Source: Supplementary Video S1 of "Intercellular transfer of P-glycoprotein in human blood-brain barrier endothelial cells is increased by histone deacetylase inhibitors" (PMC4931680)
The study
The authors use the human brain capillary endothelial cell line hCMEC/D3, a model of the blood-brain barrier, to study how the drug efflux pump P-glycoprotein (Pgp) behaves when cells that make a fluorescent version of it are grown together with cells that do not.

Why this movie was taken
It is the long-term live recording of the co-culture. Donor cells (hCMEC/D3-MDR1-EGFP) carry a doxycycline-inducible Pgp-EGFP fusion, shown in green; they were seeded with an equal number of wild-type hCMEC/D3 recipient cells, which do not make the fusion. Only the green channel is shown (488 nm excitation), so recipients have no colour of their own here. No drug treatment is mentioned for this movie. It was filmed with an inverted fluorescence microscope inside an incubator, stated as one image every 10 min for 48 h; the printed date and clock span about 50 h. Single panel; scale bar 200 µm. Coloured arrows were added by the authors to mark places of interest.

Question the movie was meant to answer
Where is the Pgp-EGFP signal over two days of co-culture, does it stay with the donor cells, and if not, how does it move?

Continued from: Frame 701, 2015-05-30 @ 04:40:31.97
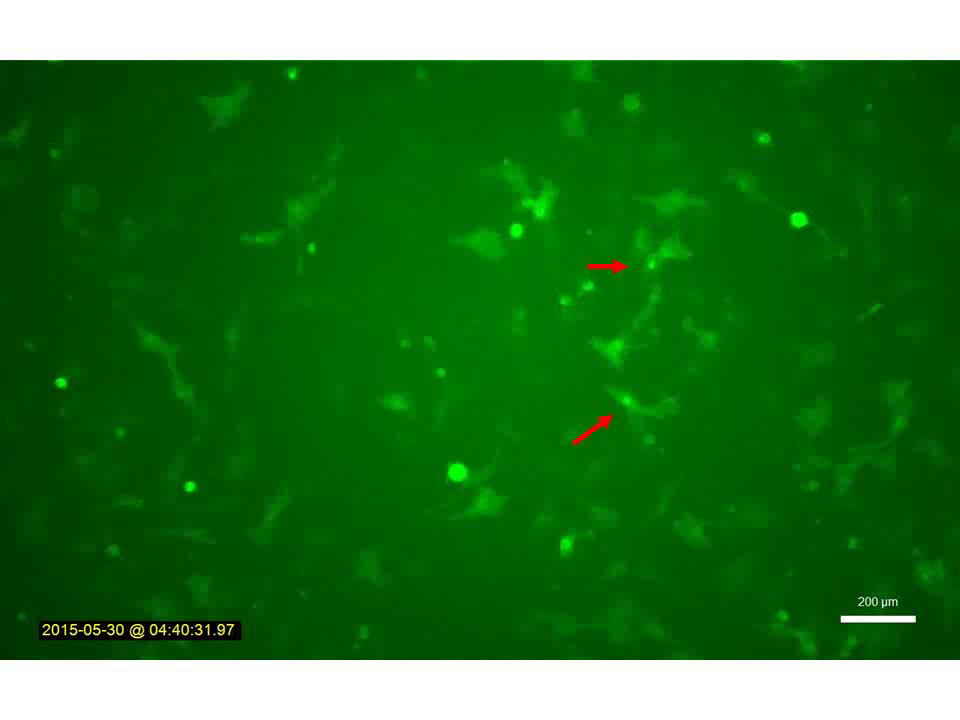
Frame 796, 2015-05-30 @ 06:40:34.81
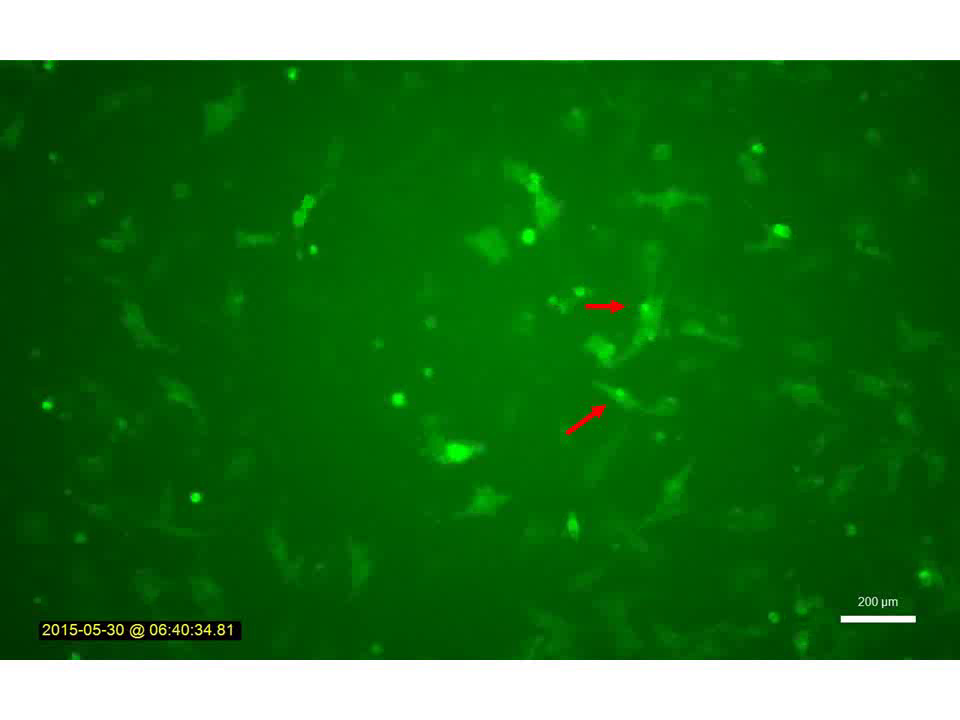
Donor cells are now dividing, which multiplies Pgp-EGFP cells without any transfer. The sphere left of the lower arrow stayed round until about 05:50, was oval at 06:00 and two-lobed by 06:10, and is now respreading. A donor at the upper left rounded with a bright rim around 06:00 and is now two adjoining bodies. The strand-trailing donor became two-lobed by 04:50 and soon respread, so its second rounding was probably the mitosis and its first was not. Another donor rounded into a ring, then shrank into a small bright body without visible daughters, so division or death remains open.

The upper arrowed spot left its partner by 05:20. That cell then stretched alongside it, meeting or overlapping the dim cell below, and since about 06:10 the spot has lain on the edge of their shared outline, where a paler segment also extends upward from the brighter part. At least two cells may therefore overlap at the spot. The fluorescence around it is brighter, but overlap or cell contraction could explain that. Adhesion or early uptake is possible, but this partner was already fluorescent.

The lower arrowed spot remains in its spindle.

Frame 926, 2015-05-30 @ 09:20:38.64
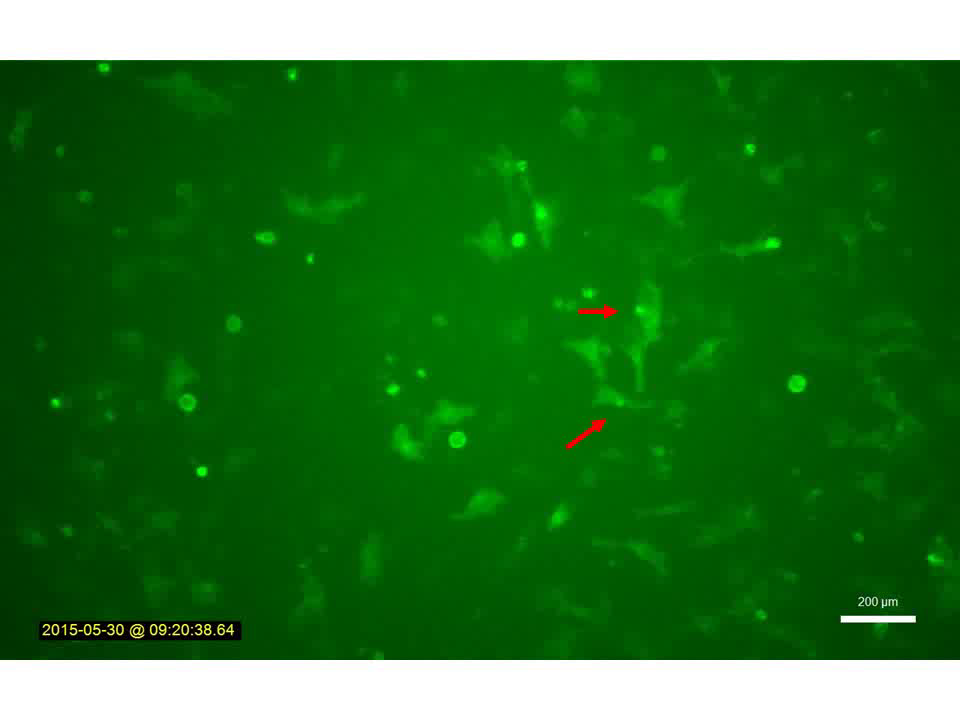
Donor cells keep rounding up and respreading, so the Pgp-EGFP population is probably still growing by division. The upper-left pair has flattened and, after separating around 08:10, again forms a broad sheet, and the bodies left of the lower arrow have spread apart, as expected of daughters. A sphere beside the latter, rimmed by 08:40, is unlikely to be a daughter re-entering mitosis so soon. It may be a neighbour, while two flattened bodies remain. Several other spheres now show a bright rim, fitting Pgp at or near the plasma membrane, but mitosis and detachment cannot yet be separated.

The upper arrowed spot has stayed on the edge of the elongated cell throughout, its longest association yet, while that cell extended a process toward the lower arrowed cell. Firm adhesion or early uptake could explain this. However, a paler segment reached upward past the spot until about 09:00, so the spot could instead belong to a fainter cell overlapping the bright one. The bright partner was already fluorescent and has not steadily brightened, so transfer of Pgp is not shown.

The lower arrowed spindle has gathered into a triangular body, keeping a thin process toward its dim neighbour. Its weaker spot now lies near the base of that process, without visibly crossing.

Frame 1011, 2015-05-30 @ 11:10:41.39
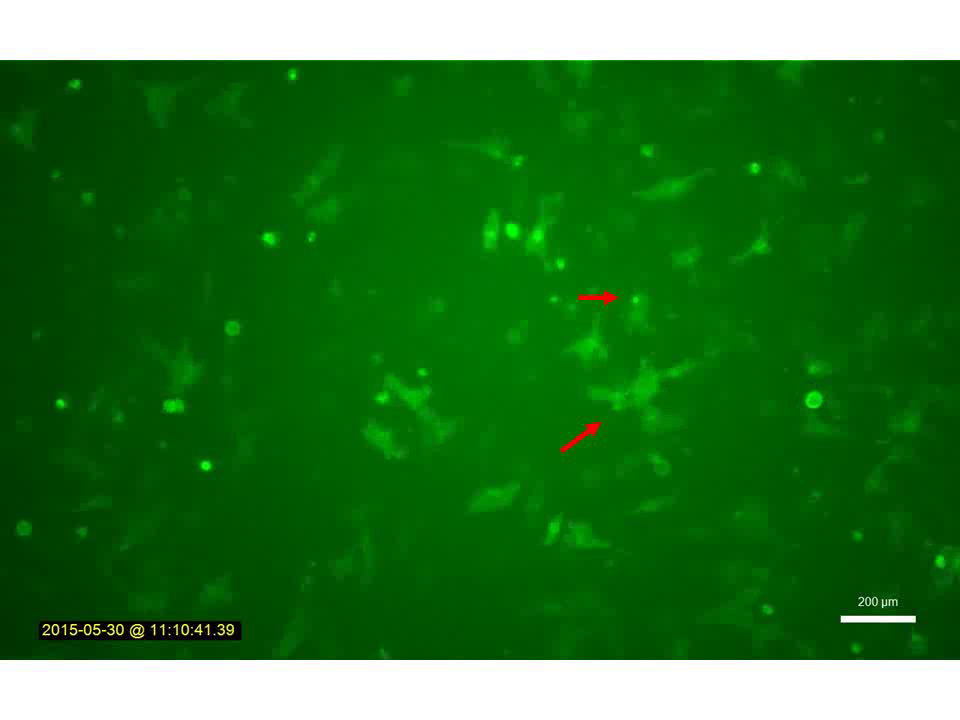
The donor cells are reshuffling their contacts, and this separates the upper arrowed spot from the bright elongated cell it had been riding on. After 10:00 that cell pulled its rear end down by roughly 200 µm, probably by actomyosin contraction and release of rear adhesions, and joined the lower arrowed cell in one branched outline. The spot stayed behind on the edge of a much fainter body, which argues against firm attachment to the bright cell. That faint cell, perhaps lying underneath all along, is now the better candidate recipient. The spot could be on it, inside it or its own bright compartment, so Pgp transfer is still not shown.

The lower arrowed spot appeared just outside its triangular cell around 10:10-10:30 and now lies at the merged outline's edge. This favours an attached particle or shed membrane over a perinuclear pool.

The rimmed sphere left of the lower arrow turned oval at 10:00 and by 10:10 was a two-part bar that respread, so it was probably a dividing cell. Farther left, another sphere lost its shape at 10:30 and is two-lobed by 11:10, also probably dividing, whereas the sphere at the far right remains round.

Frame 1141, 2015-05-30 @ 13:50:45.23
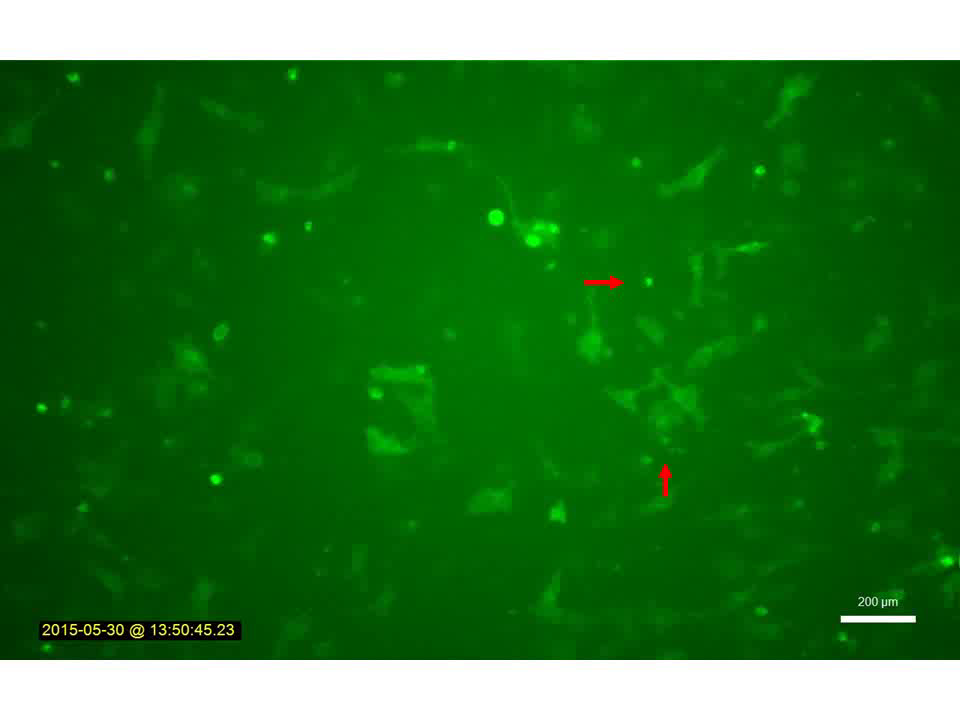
The donor cells' crawling has now parted both arrowed Pgp-EGFP spots from their earlier partners. From about 12:30 the faint body under the upper spot drew downward while the spot went the other way, about 85 µm between 12:00 and 13:00. A thin faint strand seemed to join them at 12:40-12:50 and was gone by 13:00. This fits a particle stuck to the faint cell's surface and pulled off as the cell left, rather than one already inside it. An unlabelled recipient could be carrying the spot now, but a drifting or substrate-bound fragment would look the same.

The lower spot gives better evidence of a handover. The dim cell below met the merged cells by 12:30, the spot lay between them around 12:50, and by 13:20 it sat on the dim cell's far edge, where it remains, while the triangular cell stayed behind. A particle passing between cell surfaces fits this. Because the new partner was already fluorescent, it may be another donor, and neither uptake nor functional Pgp is shown.

A donor near the Y-shaped cell rounded within 20 minutes and has stayed spherical for over two hours, long enough to make mitotic arrest or detachment plausible alternatives to normal division.

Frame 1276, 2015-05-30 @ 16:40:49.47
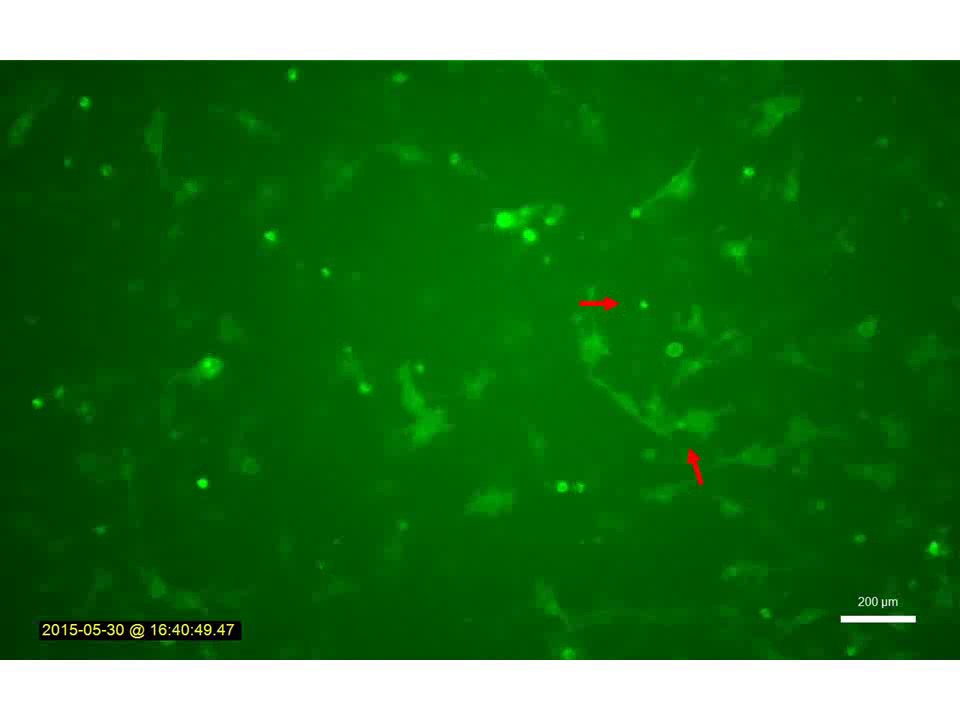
Donor cells are forming and breaking contacts quickly, and neither arrowed Pgp-EGFP spot stays with one partner. The faint cell that the upper spot had lain on this morning shortened into an oval, then rounded into a rimmed sphere by about 14:20. The spot moved roughly 125 µm back toward it, came within about 50 µm between centres at 15:20-15:40, then drew away, still compact and leaving no visible label behind. The sphere's rim suggests Pgp-EGFP over much of that cell's surface, which probably fits a weak donor better than a recipient of one spot. It is still undivided, so mitosis is possible but unconfirmed.

The lower spot stood apart below the cluster around 14:10-14:50, which weakens a stable handover to the dim cell. By 15:40 it lay at the foot of the right-hand cell, and it now sits where that cell meets a neighbour stretched roughly 250 µm. That fits surface-bound membrane being picked up by crawling cells, although overlap is possible and both partners already fluoresce, so transfer of Pgp into a recipient remains unproven.

The long-lasting sphere near the Y-shaped cell now merges with a spread body, by respreading or overlap. Lower down, a compact donor rounded, elongated and became two unequal bodies, through division or fragmentation.

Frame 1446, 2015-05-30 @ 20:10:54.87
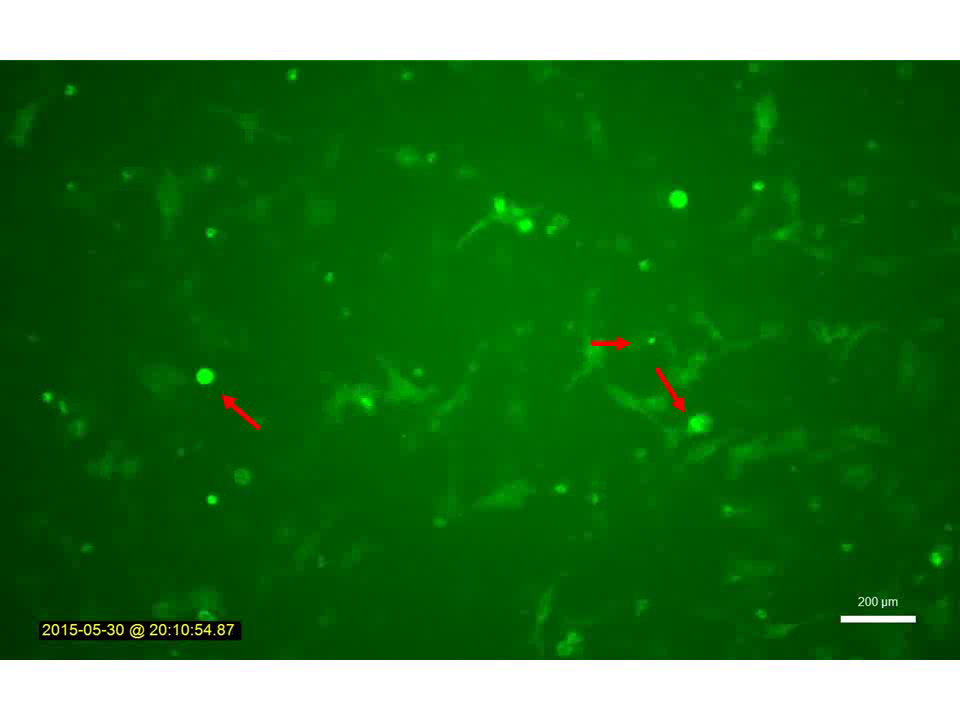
Several Pgp-EGFP donors are now giving up their spread shape and rounding, probably by dismantling adhesions and raising cortical tension. The newly arrowed donor at the left became a sphere by 16:50 and has stayed undivided for more than three hours. That outlasts the clearest divisions seen earlier, so delayed mitosis or detachment is as plausible as normal mitosis. A donor above the upper arrowed spot compacted from 18:20 and was spherical by 19:30. Concentration of existing label can explain the brightening of both.

The lower arrowed spot stayed near the lower edge of its partner until about 19:10, then became hard to distinguish. That partner contracted into a bright body between 19:30 and 20:10. Uptake is possible, but overlap or loss of focus would also hide the spot, and this brightening is too abrupt to read as acquired Pgp.

The rimmed sphere that had been the upper spot's faint partner stayed round until about 17:10, widened into a bright plate at 17:20 and by 17:30 had merged with the spread cells on either side. That could be cleavage or simple respreading, since two daughters are not resolved. The upper spot remains compact and has moved about 100 µm closer to the spread cells below, still without visible transfer.

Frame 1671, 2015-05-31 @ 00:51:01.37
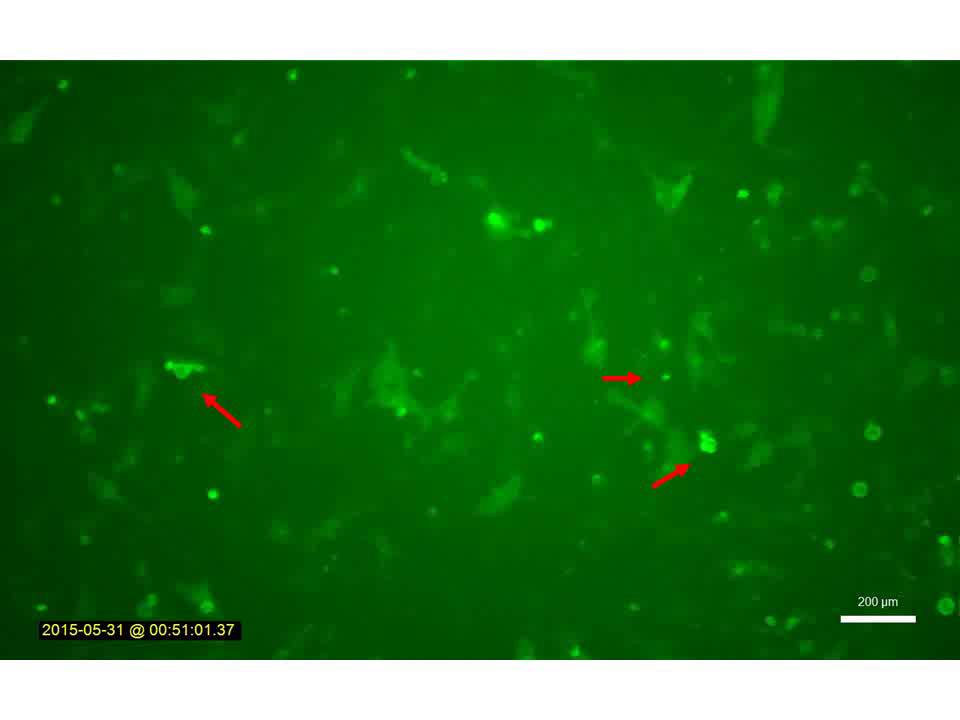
Several rounded Pgp-EGFP donors have now met different fates. The sphere above the upper arrowed spot stayed round until 20:40, became a lobed bar within ten minutes and was a dimmer, spread V by 22:30, fitting cleavage about an hour after rounding, although two daughters are not clearly separated. The left and lower arrowed donors have not respread normally. The left one lost its sphere by 20:40, was a bright ring with processes by 21:40, recompacted, and is now broad and lobed. The lower one was a smooth sphere from about 20:20 until 22:10, elongated at 22:20, and by 22:30 was a smaller rimmed body with a beaded string beside it. The string curled into a C around 23:40 and has gathered back into a knobbly cluster.

Such beading suggests blebbing, when cortical contraction pushes out membrane, through apoptosis or a disturbed division; the elongation just before it favours a disturbed division. It offers a plausible source of Pgp-bearing fragments for neighbours to take up, and the lower cluster borders a faint spread cell, but uptake is not visible.

A small round cell has approached the upper spot, with a faint strand seeming to link them around 22:30. It could be a tether or thin cell process; no label visibly crosses.

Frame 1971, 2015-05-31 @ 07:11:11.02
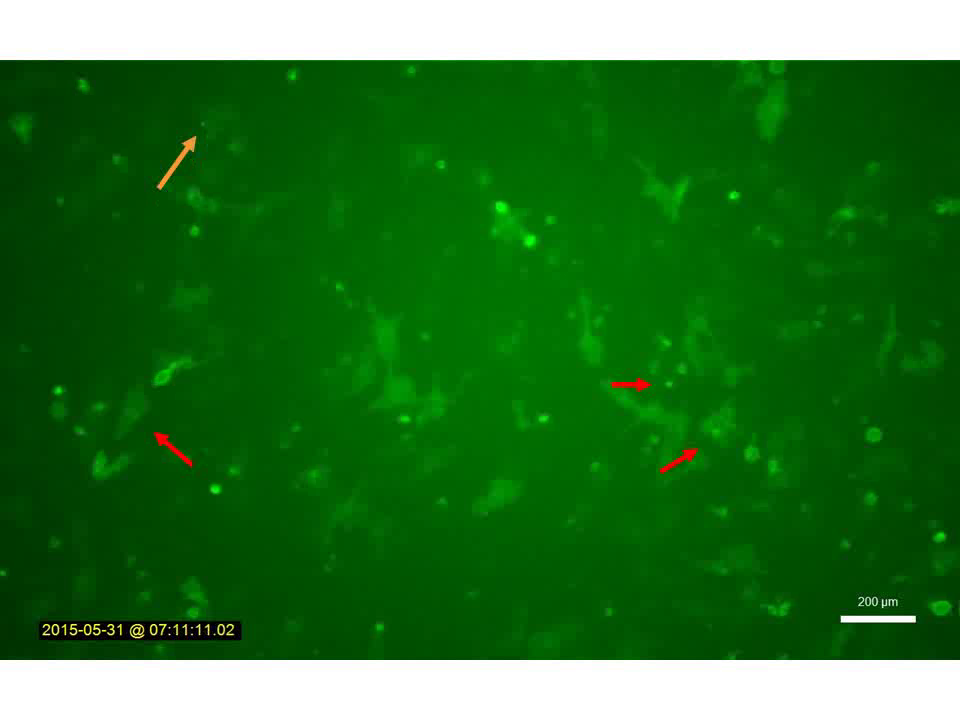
A free Pgp-EGFP particle now crosses the culture. At 05:30 it appears as a tiny dot about 125 µm from a bright, recently rounded cell, then travels roughly 1.6 mm in 80 minutes on a nearly straight path, passing over several cells. At about 20 µm/min it is much too fast for cell crawling and too directed for diffusion, so the medium is probably carrying a large vesicle or cell debris. It becomes hard to follow near a faint cell around 07:00. Its source and any capture are not shown, but Pgp-bearing material clearly does leave cells.

The lower arrowed donor survives. Its cluster respread by about 02:30, which argues against apoptosis. Another bright body appeared from 01:20 about 85 µm away at the foot of its faint neighbour, without the cluster visibly losing a piece, so it was more likely that neighbour rounding than a daughter. It had flattened and dimmed by about 04:00.

The left donor respread into an elongated body, and its arrow now follows a faint cell below, which has not brightened. At far lower left, a sphere present from about 04:00 is now a spread V.

The upper spot stays compact. The small round cell above it left its own faint body by 03:00 and lay about 40 µm from the spot by 05:20, without merging. Pgp transfer remains unproven.

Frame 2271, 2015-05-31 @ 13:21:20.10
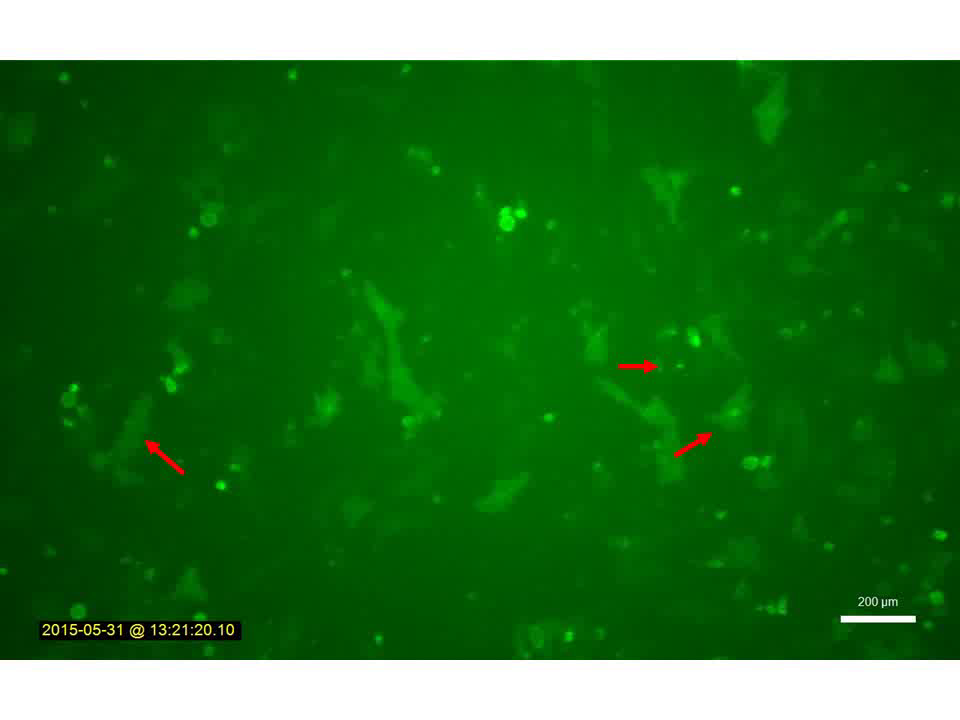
Several spread Pgp-EGFP donors round up in this interval, and one gathers its neighbours with it. In the upper middle, a faint sheet bordered by two bright bodies became a rimmed sphere by 08:30, and by 11:21 the bodies had closed in around it. They may have been stuck to the sheet and pulled in as it contracted. It has stayed undivided for nearly five hours, so mitotic delay or detachment is plausible; this clustering is contact, not transfer.

Near the upper arrow, the small round body moved up to a faint, ring-shaped cell, and between 10:40 and 10:50 a much brighter compact body took its place as one faint arm of that cell disappeared. So sudden a change fits a spread cell contracting and concentrating its own label, not gradual uptake of Pgp. The arrowed spot itself remains compact and separate from spread cells.

At the left, the bright elongated donor drew away from a dimmer companion, linked by a thin strand at 09:11, then nearly touched the arrowed faint cell by about 10:50. That cell lengthened but did not brighten, so proximity to a strong donor has not visibly given it more Pgp.

The lower arrowed cell is now triangular with a central bright spot, similar to the one it had at 07:11. A spot that moves with its cell fits an internal compartment or firmly attached donor material, but overlap remains possible.

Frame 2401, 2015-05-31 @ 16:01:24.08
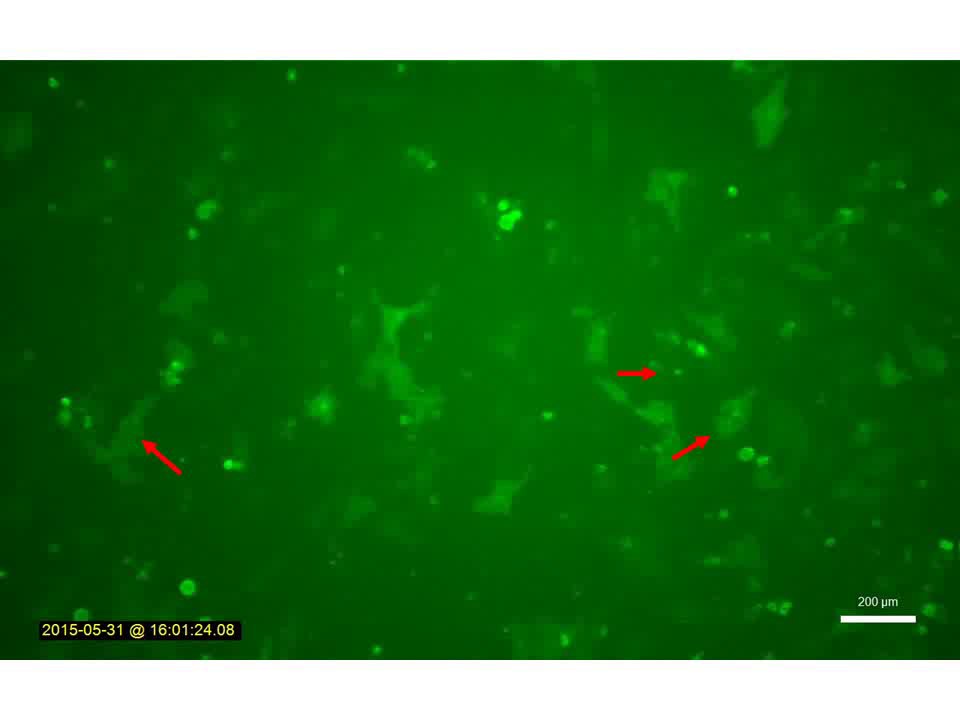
Pgp-EGFP cells are still reshaping, and one donor at the lower left is probably entering mitosis. It stayed a flat triangle until about 15:10, contracted over the next 20 minutes, then was a smooth, rimmed sphere by 15:40. Such abrupt rounding fits adhesion release and rising cortical tension, and the concentrated label explains its brightening; daughters are not yet visible. The upper-middle cluster, by contrast, has kept its rounded cell for about seven and a half hours, making ordinary mitosis unlikely and arrest or detachment more plausible.

In the centre, the long donor has forked at its upper end, probably as competing actin protrusions extend.

The left arrowed cell now reaches a narrow tip close to the bright donor above, while to its right a compact bright cell has moved from roughly 60 µm away, between centres, to touch or overlap a dim body since about 14:40. Neither faint partner clearly brightens.

The lower-right arrowed cell has broadened and its central spot is less distinct, through dispersal, flattening or focus. The upper arrowed spot remains separate, so Pgp transfer is still unproven.

